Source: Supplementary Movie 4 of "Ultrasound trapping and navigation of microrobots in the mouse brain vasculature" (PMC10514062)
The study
The authors inject gas-filled, lipid-shelled fluorescent microbubbles into the tail vein of living, anaesthetised C57BL/6 mice, apply ultrasound through small piezo transducers glued to the skull, and watch the bubbles in brain vessels by two-photon microscopy through a cranial window. They call clusters of bubbles microswarms.

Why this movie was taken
It tests switching between transducers at a branched vessel. After a title card, the left inset shows the vessels in the window (scale bar 200 µm), piezos 1 to 4 at left, top, right and bottom, and a yellow box that appears to mark the filmed region. The right panel is the close-up (scale bar 25 µm): red-to-yellow signal is microbubble fluorescence, the arrow gives blood flow, and the yellow line is a manual track; the red circles are not explained. A label names the active transducer: 2 first, then another (1 in the matching figure). Drive: 490 kHz, 45 V peak-to-peak. Captured at 3 frames per second, played at 8; a clock is printed.

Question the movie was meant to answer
How do the microbubbles in a branched vessel behave when different transducers are switched on?

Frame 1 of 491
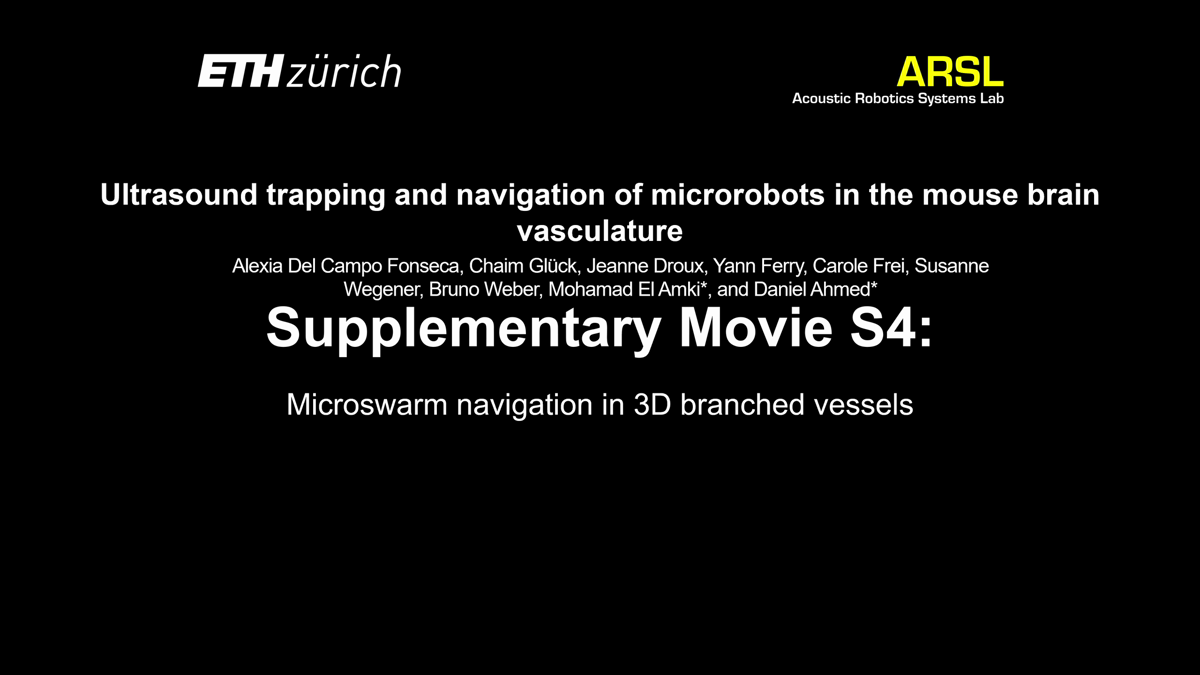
The system is the living blood supply of the mouse cortex, where pial arteries feed penetrating arterioles and capillaries, and venules drain back to the surface. Heartbeat-driven pressure keeps plasma and red cells moving, fastest along the axis and slowest beside the endothelium, and at each branch point anything carried normally divides roughly as the flow does. Microbubbles injected into the tail vein reach these vessels after crossing the lungs; with a lipid shell around gas, they are small enough to travel with the red cells and should simply be washed downstream.

Ultrasound adds a competing force. Because gas is far more compressible than blood, bubbles pulsate in the sound field; in other work, pulsating bubbles attract one another (secondary Bjerknes force) and are pushed by the incoming wave (primary radiation force), often toward a wall, where drag is weaker. The experiment asks whether clusters formed this way can hold or move against flow, and whether changing the active transducer redirects them at a branch.

So far only the title card is present, announcing microswarm navigation in 3D branched vessels. No vessel, bubble or flow is visible, so the starting state of the circulation and bubbles remains unknown, and the title's claim is still to be tested.

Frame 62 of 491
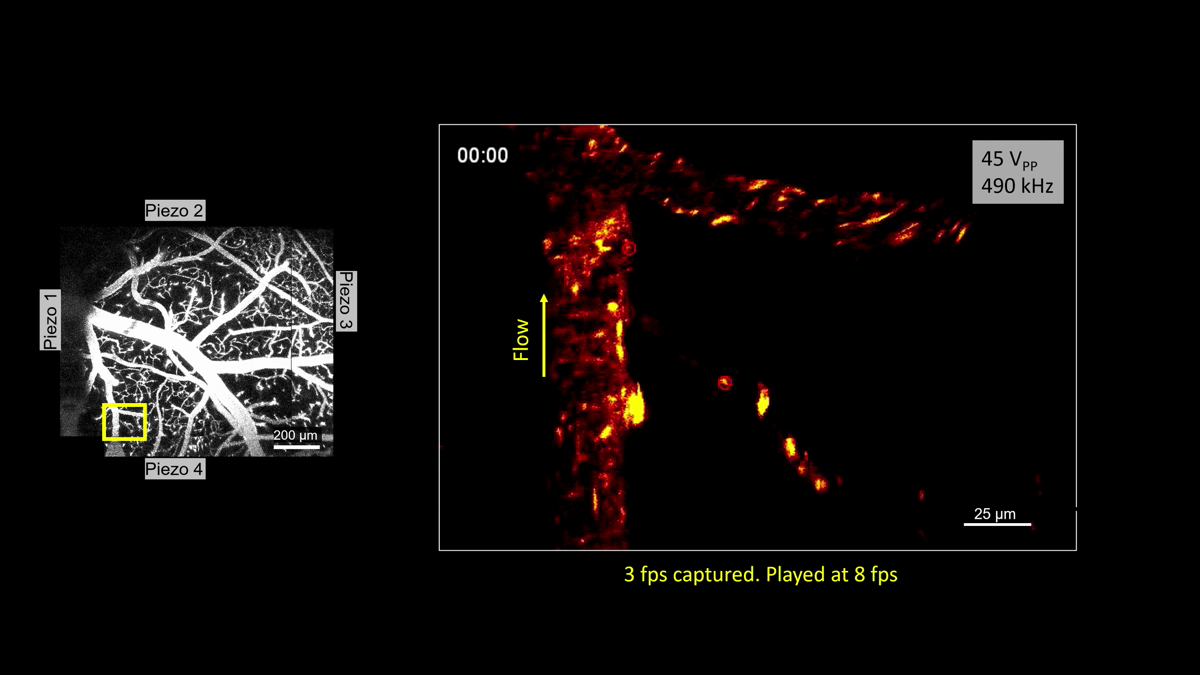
The cortical circulation is now in view and already carries microbubbles. A trunk vessel about 30 µm wide meets a narrower side vessel, and bubble fluorescence speckles both lumens. In the side vessel it forms oblique streaks, probably objects carried along by blood while the laser scanned them.

Against this dispersed population, a compact body roughly 7 by 14 µm sits at the trunk's wall on the side-vessel side, with smaller bright spots along the same wall downstream. It is larger than a single bubble would normally be, so it is probably a cluster in the slow near-wall layer, where drag is weakest. Adhesion, or lodging at the mouth of a small branch, could also explain it.

A string of bright spots beyond the trunk probably marks bubbles in a capillary partly in focus. The arrow gives trunk flow toward the junction, but not whether the side vessel receives or supplies blood. At clock zero no transducer is labelled active, so this wall position cannot yet be credited to ultrasound.

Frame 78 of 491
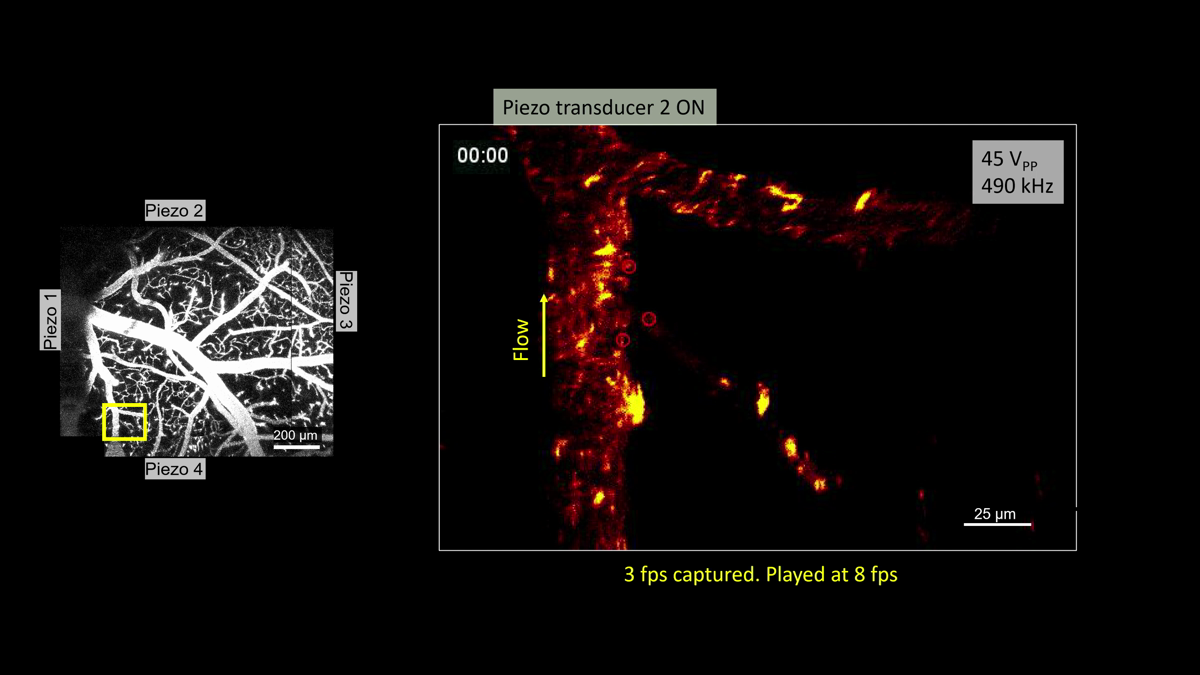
Transducer 2 is now labelled on, but flow still dominates and no bubble response to sound is yet clear. The bright spots in the trunk and the streaks in the side vessel occupy new positions, as expected if blood keeps replacing the bubbles in both lumens. The small spots along the trunk wall downstream of the large body are gone from their earlier places, so they were probably passing bubbles rather than adherent ones. Bright patches now lie slightly inside that wall, but turnover alone could produce them.

The large body has stayed put, as has the string of spots beyond the trunk, so those spots are probably held in a stalled or very slow capillary. A faint trail now leads from them toward the trunk, making a small branch there more plausible.

Transducer 2 lies toward the trunk's downstream end, so a direct push away from it would oppose flow, although skull reflections could alter this. The clock still reads zero, making this essentially the starting state.

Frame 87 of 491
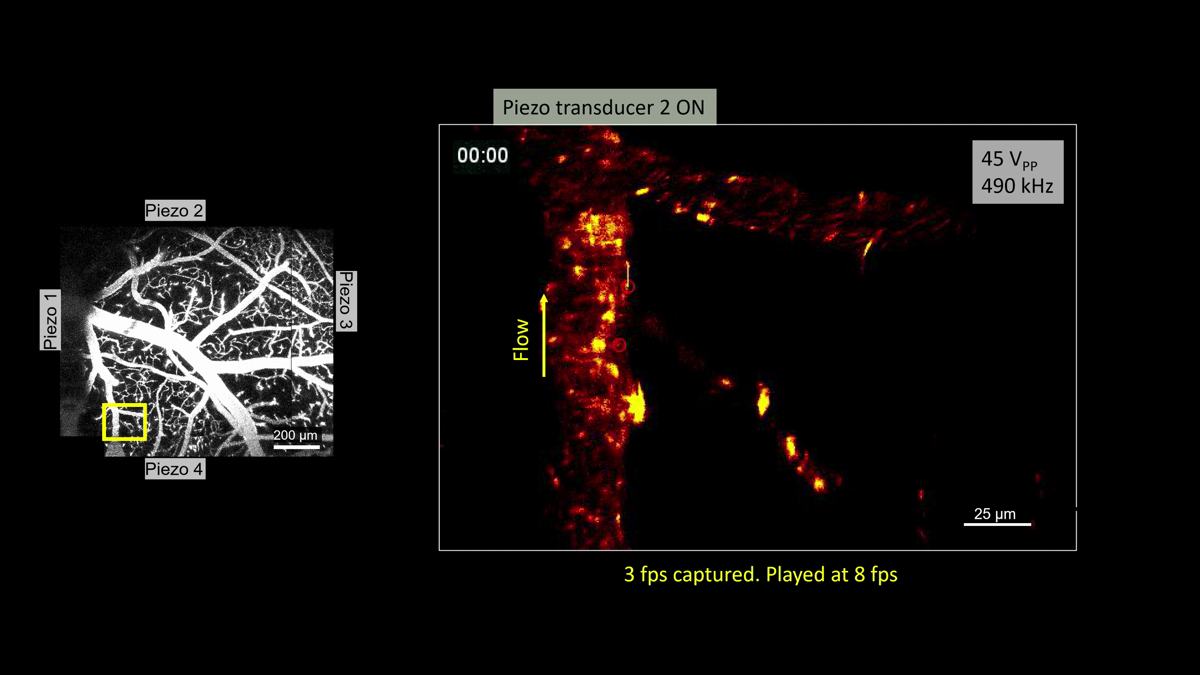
The trunk's whole bubble population is now moving against the labelled flow while transducer 2 is on. From one capture to the next the bright groups shift together away from the junction, past the faint branch mouth and toward the large wall body, by about 7 µm each time, or roughly 25 µm/s. Just before the junction a speckled patch roughly 15 µm across appears. With everything around it travelling away from the junction, it is probably a dense batch entering the trunk there, and nothing yet shows bubbles being drawn together.

Transducer 2 lies beyond the junction, so a push away from it would send bubbles this way. In zebrafish vessels, ultrasound has driven single microbubbles upstream (PMC8956268). Blood running opposite to the arrow would do the same, and one image before the label cannot decide between them.

The manual track begins on the trunk wall and its circle moves about 9 µm in one capture, in step with the neighbouring bubbles, although no distinct bubble stands out beneath it. Side-vessel streaks are replaced completely between captures, so blood there is faster, and the large body holds position.

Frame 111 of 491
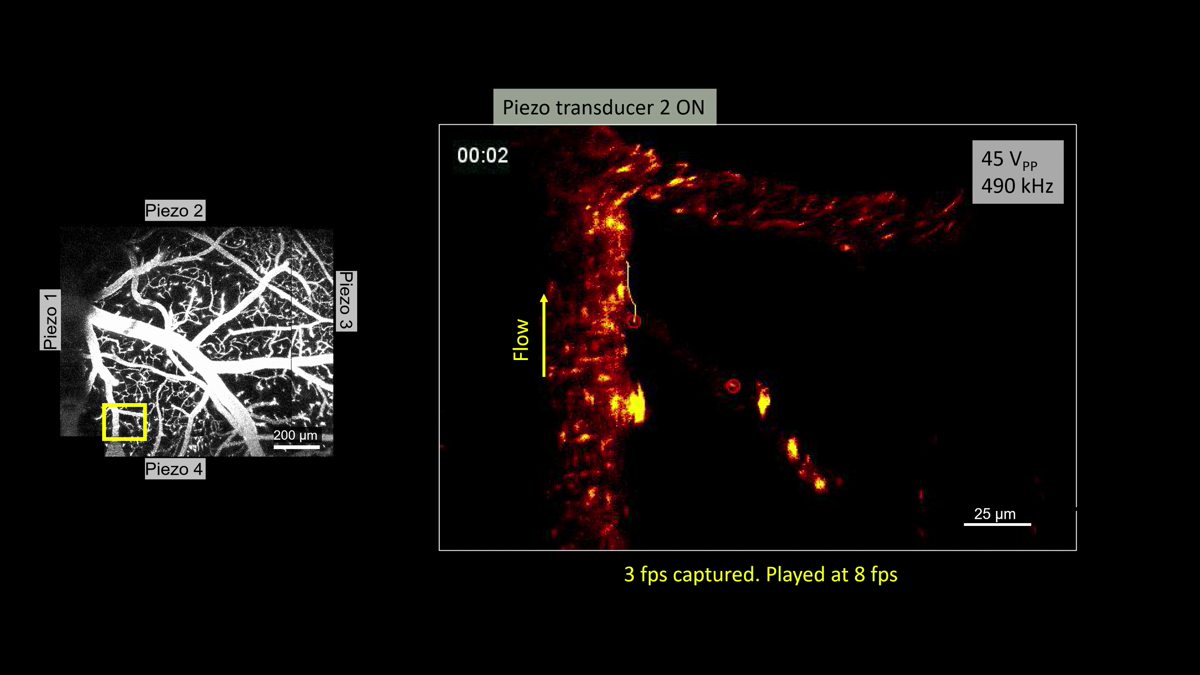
Bubbles throughout the trunk keep travelling against the labelled flow, and the patch before the junction moves off with them. It spreads away from the junction toward the branch mouth by about 1 s, a second dense batch enters behind it, and by 2 s that too has spread into scattered groups. This is transport of successive batches, so no stable swarm has formed, but neither is flow sweeping the bubbles toward the junction.

Bubbles near the middle of the lumen shift about 9 µm per capture and those at the walls 4–6 µm, a profile expected of fluid carrying bubbles along. A purely acoustic push against ordinary flow should do best near the walls. Blood moving slowly opposite to the arrow is therefore a serious alternative, although driven bubbles could also drag plasma with them. At 15–35 µm/s the motion is about a hundredth of usual mouse cortical venule speeds (PMC10362155).

The manual track extends about 13 µm, near 6 µm/s, slowing as it reaches the faint small branch. Within that capillary the bright spot nearest the trunk has crept about 2 µm outward, so the capillary is not stalled. The large body stays fixed.

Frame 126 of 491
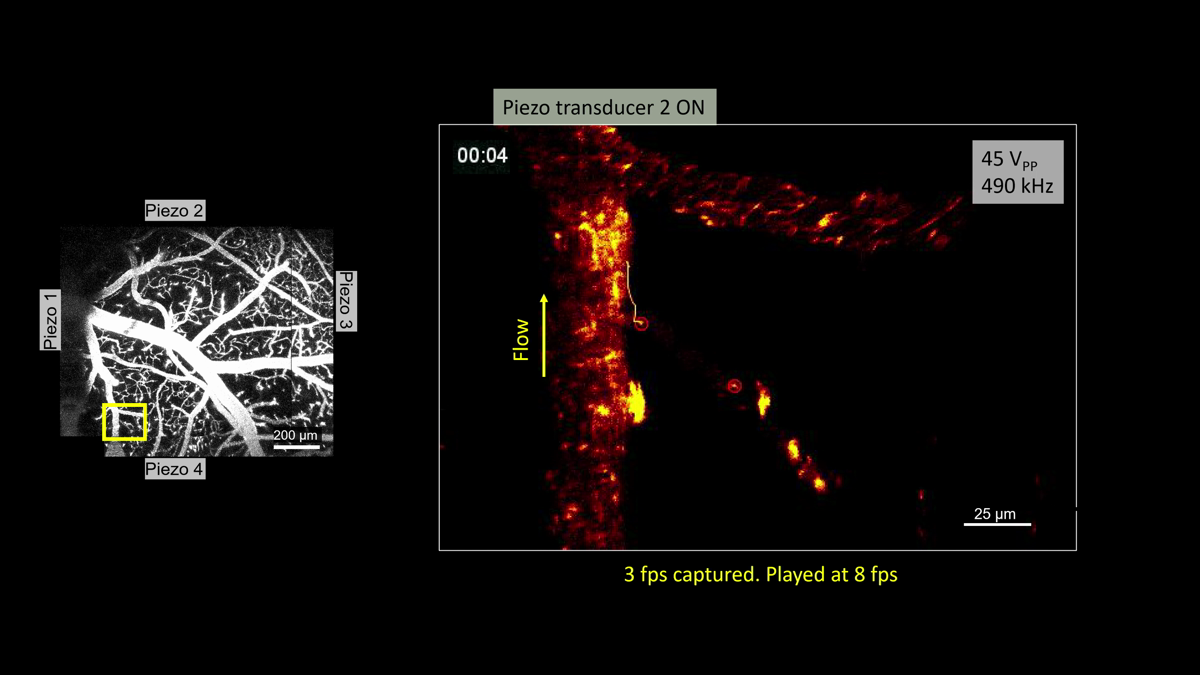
Another dense batch of bubbles enters the trunk at the junction and starts along it, still against the labelled flow. Its leading groups run ahead toward the branch mouth at about 3 s while fresh bubbles fill in behind, so by 4 s the patch is roughly 20 µm across with a tail along the side-vessel half of the lumen. Repeated appearance at the same site is what a bubble supply arriving through the junction would give; attraction and trapping there are not needed to explain it. The individual groups continue to shift by about 7 µm between captures, which a trapped swarm would not do.

The favoured half of the lumen may reflect how the incoming stream hugs the corner from the side vessel, or a sideways acoustic push.

The tracked object has left its trunk-wall course and turned about 3 µm outward at the mouth of the small branch. The bright spot ahead of it in the capillary creeps about 1 µm the same way, so both point to outward movement in this branch. The large body remains fixed to the wall.

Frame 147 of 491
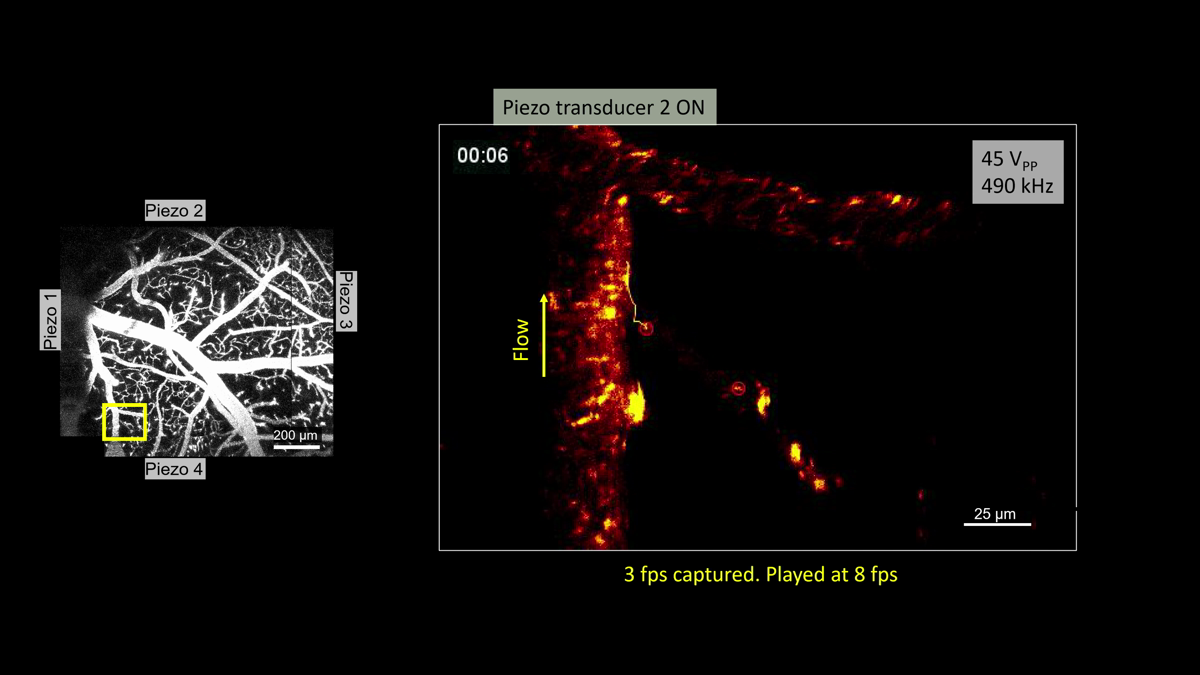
The bubble batch that filled the trunk beside the junction has been carried away from it, against the labelled flow. Its bright groups lie near the branch mouth one or two captures later, a further batch follows from the junction by 5 s, and by 6 s bright groups reach back beside the large wall body while the corner has thinned. The groups can be followed from capture to capture as a drifting pattern, so bubbles queuing behind slowed neighbours, or arrivals from the trunk's other end, no longer fit. What drives the pattern is still open: a push away from transducer 2, or plasma itself moving this way.

The tracked object creeps about 2–3 µm into the small branch, and the bright capillary spot ahead of it moves just over 1 µm in the same direction. A resolved bubble moving outward makes real transport in this branch secure, without settling whether plasma or sound carries it. A branch filling from a trunk whose contents move past its mouth would behave this way.

The next bright body along the capillary stays held, as does the large trunk body, and blood keeps replacing side-vessel bubbles.

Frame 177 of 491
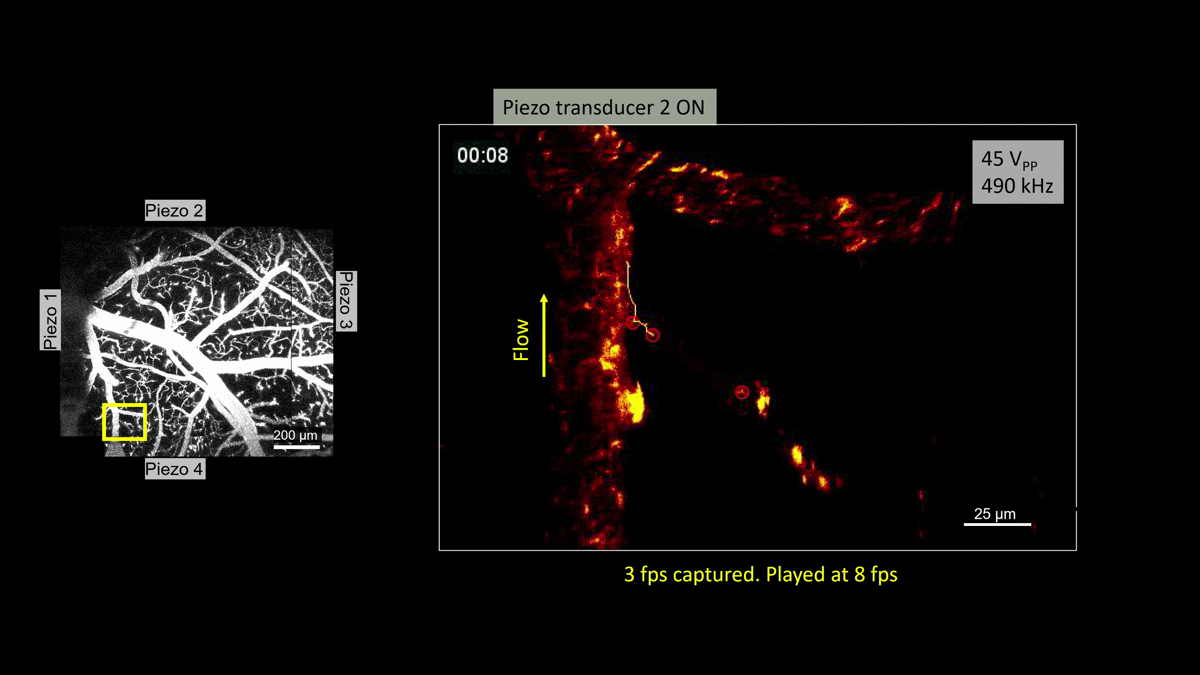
Bubbles go on entering the trunk at the junction and travelling away from it against the labelled flow, now at roughly 30 µm/s. The patch beside the junction after 6 s lies farther along the trunk at 7 s, and by 8 s bright groups remain just short of the large wall body. Each patch is therefore a new batch passing through, and no swarm forms or migrates as one body. The densest fluorescence has narrowed to a band on the side-vessel half, consistent with a sideways acoustic push or with a smaller supply to the rest of the lumen.

The tracked object creeps steadily, about 3 µm farther along the small branch. A second circle appears on the trunk-wall route and then at the branch mouth; if the circles mark detected bubbles, another may be following, though none is resolved. The bright capillary spot ahead advances a further 2 µm or so. Its motion and the tracked object's agree in direction and nearly in speed, as a shared slow current would give, while a common acoustic push is also possible. The large body holds.

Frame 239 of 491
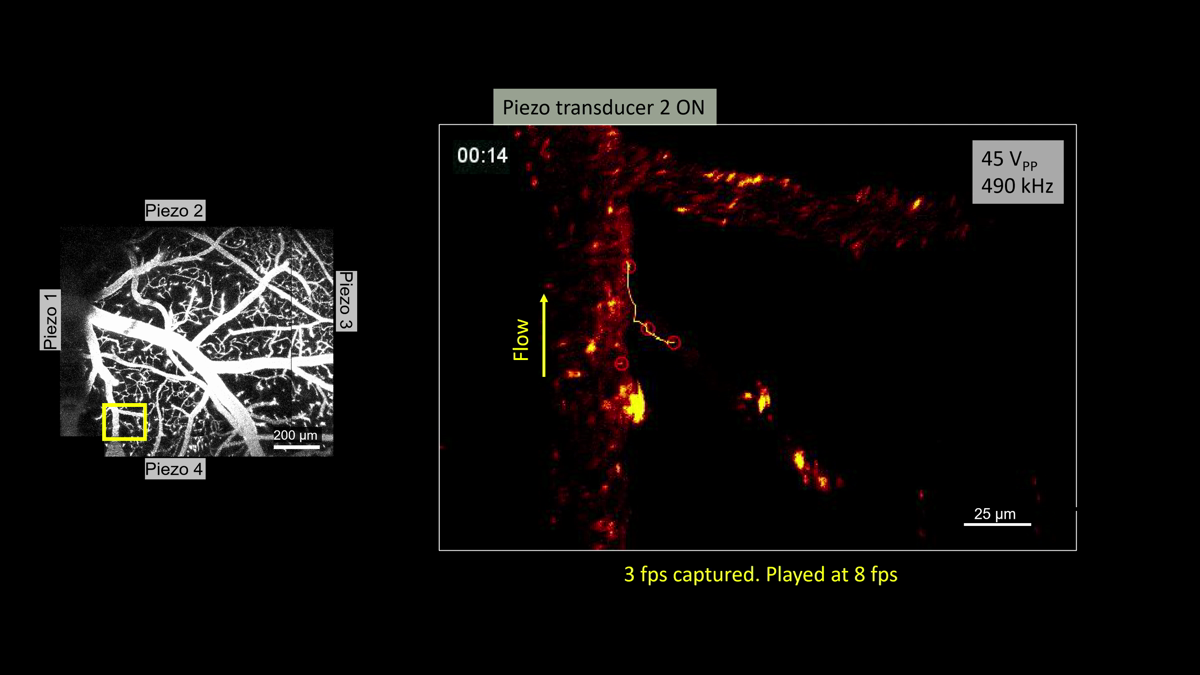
The trunk's bubbles speed up along the same course, away from the junction and against the labelled flow. By 10–14 s the pattern shifts about 16 µm per capture, near 60 µm/s, with parts of the side-vessel half faster still. The dense patch about 20 µm across at 10 s is another incoming batch: its groups string out past the branch mouth toward the large body within four captures, and by 12–14 s few bubbles follow. Nothing in the transducer label or drive changes, so the acceleration does not suggest a constant push alone; a changing blood flow, or fewer bubbles crowding the lumen, could add to it.

In the small branch the tracked object advances about 8 µm, roughly 1 µm/s until 13 s and then about 3 µm in the last second. Another mark appears on the trunk wall and later inside the mouth, so a second object may be following. The bright capillary spot creeps 2–3 µm and slows as it nears the fixed body ahead, while fainter bubbles start moving away from that body's far side. The capillary is therefore open past it, and slow plasma drainage or sound could carry bubbles through.

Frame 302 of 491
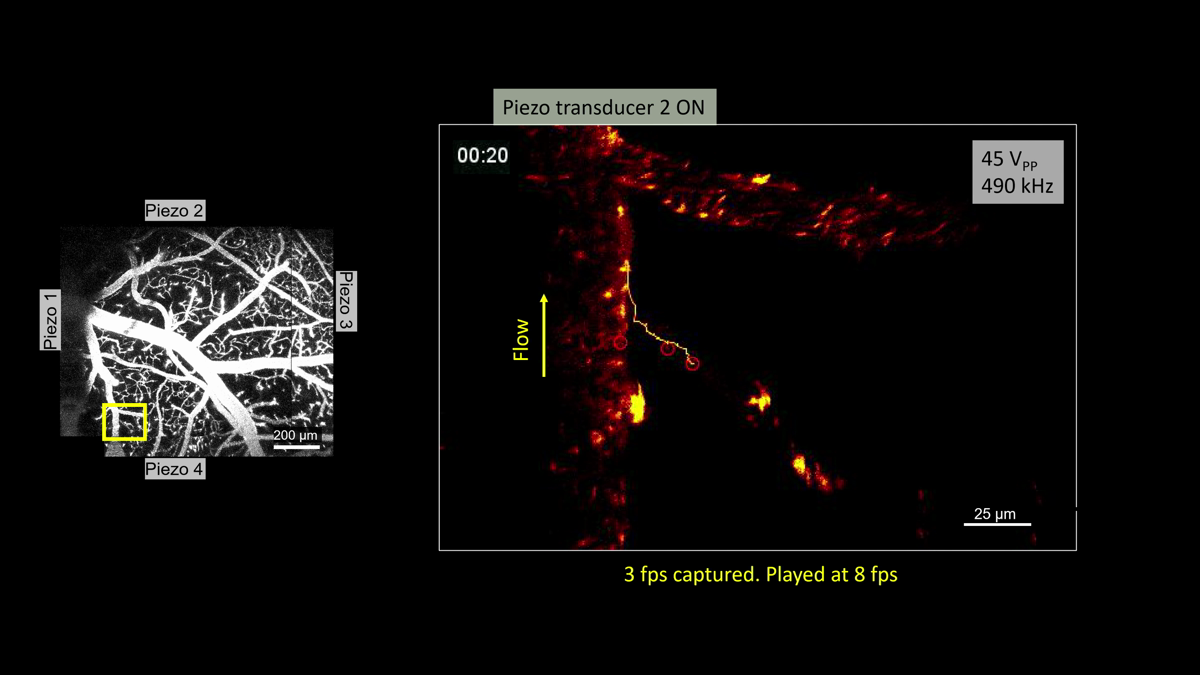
Two objects now appear to move through the small branch in single file. The leading tracked object advances about 11 µm outward in 6 s, faster than its earlier average, with a second mark 9–11 µm behind. Farther along, the resolved capillary bubbles also move outward, but only by about 2 µm: the spot nearest the trunk reaches the fixed bright body by about 20 s and merges with it visually, while fainter bubbles drift on beyond. Shared direction fits plasma draining outward or a push away from transducer 2. The unequal speeds suggest that resistance, confinement or wall contact differs from bubble to bubble. The two tracked objects remain too faint to resolve.

In the trunk, bubbles are being lost from the mid-lumen while the side-vessel wall stays lined. Mid-lumen fluorescence has fallen to roughly a third of its starting level but the wall strip has hardly changed, and a ragged band about 40 µm long forms there at 18 s before thinning by 20 s. A sideways push into slower flow would do this, as would a dwindling supply with slow clearance at the wall. Lumen bubbles now outrun the capture interval, so their direction can no longer be read. The large body stays fixed.

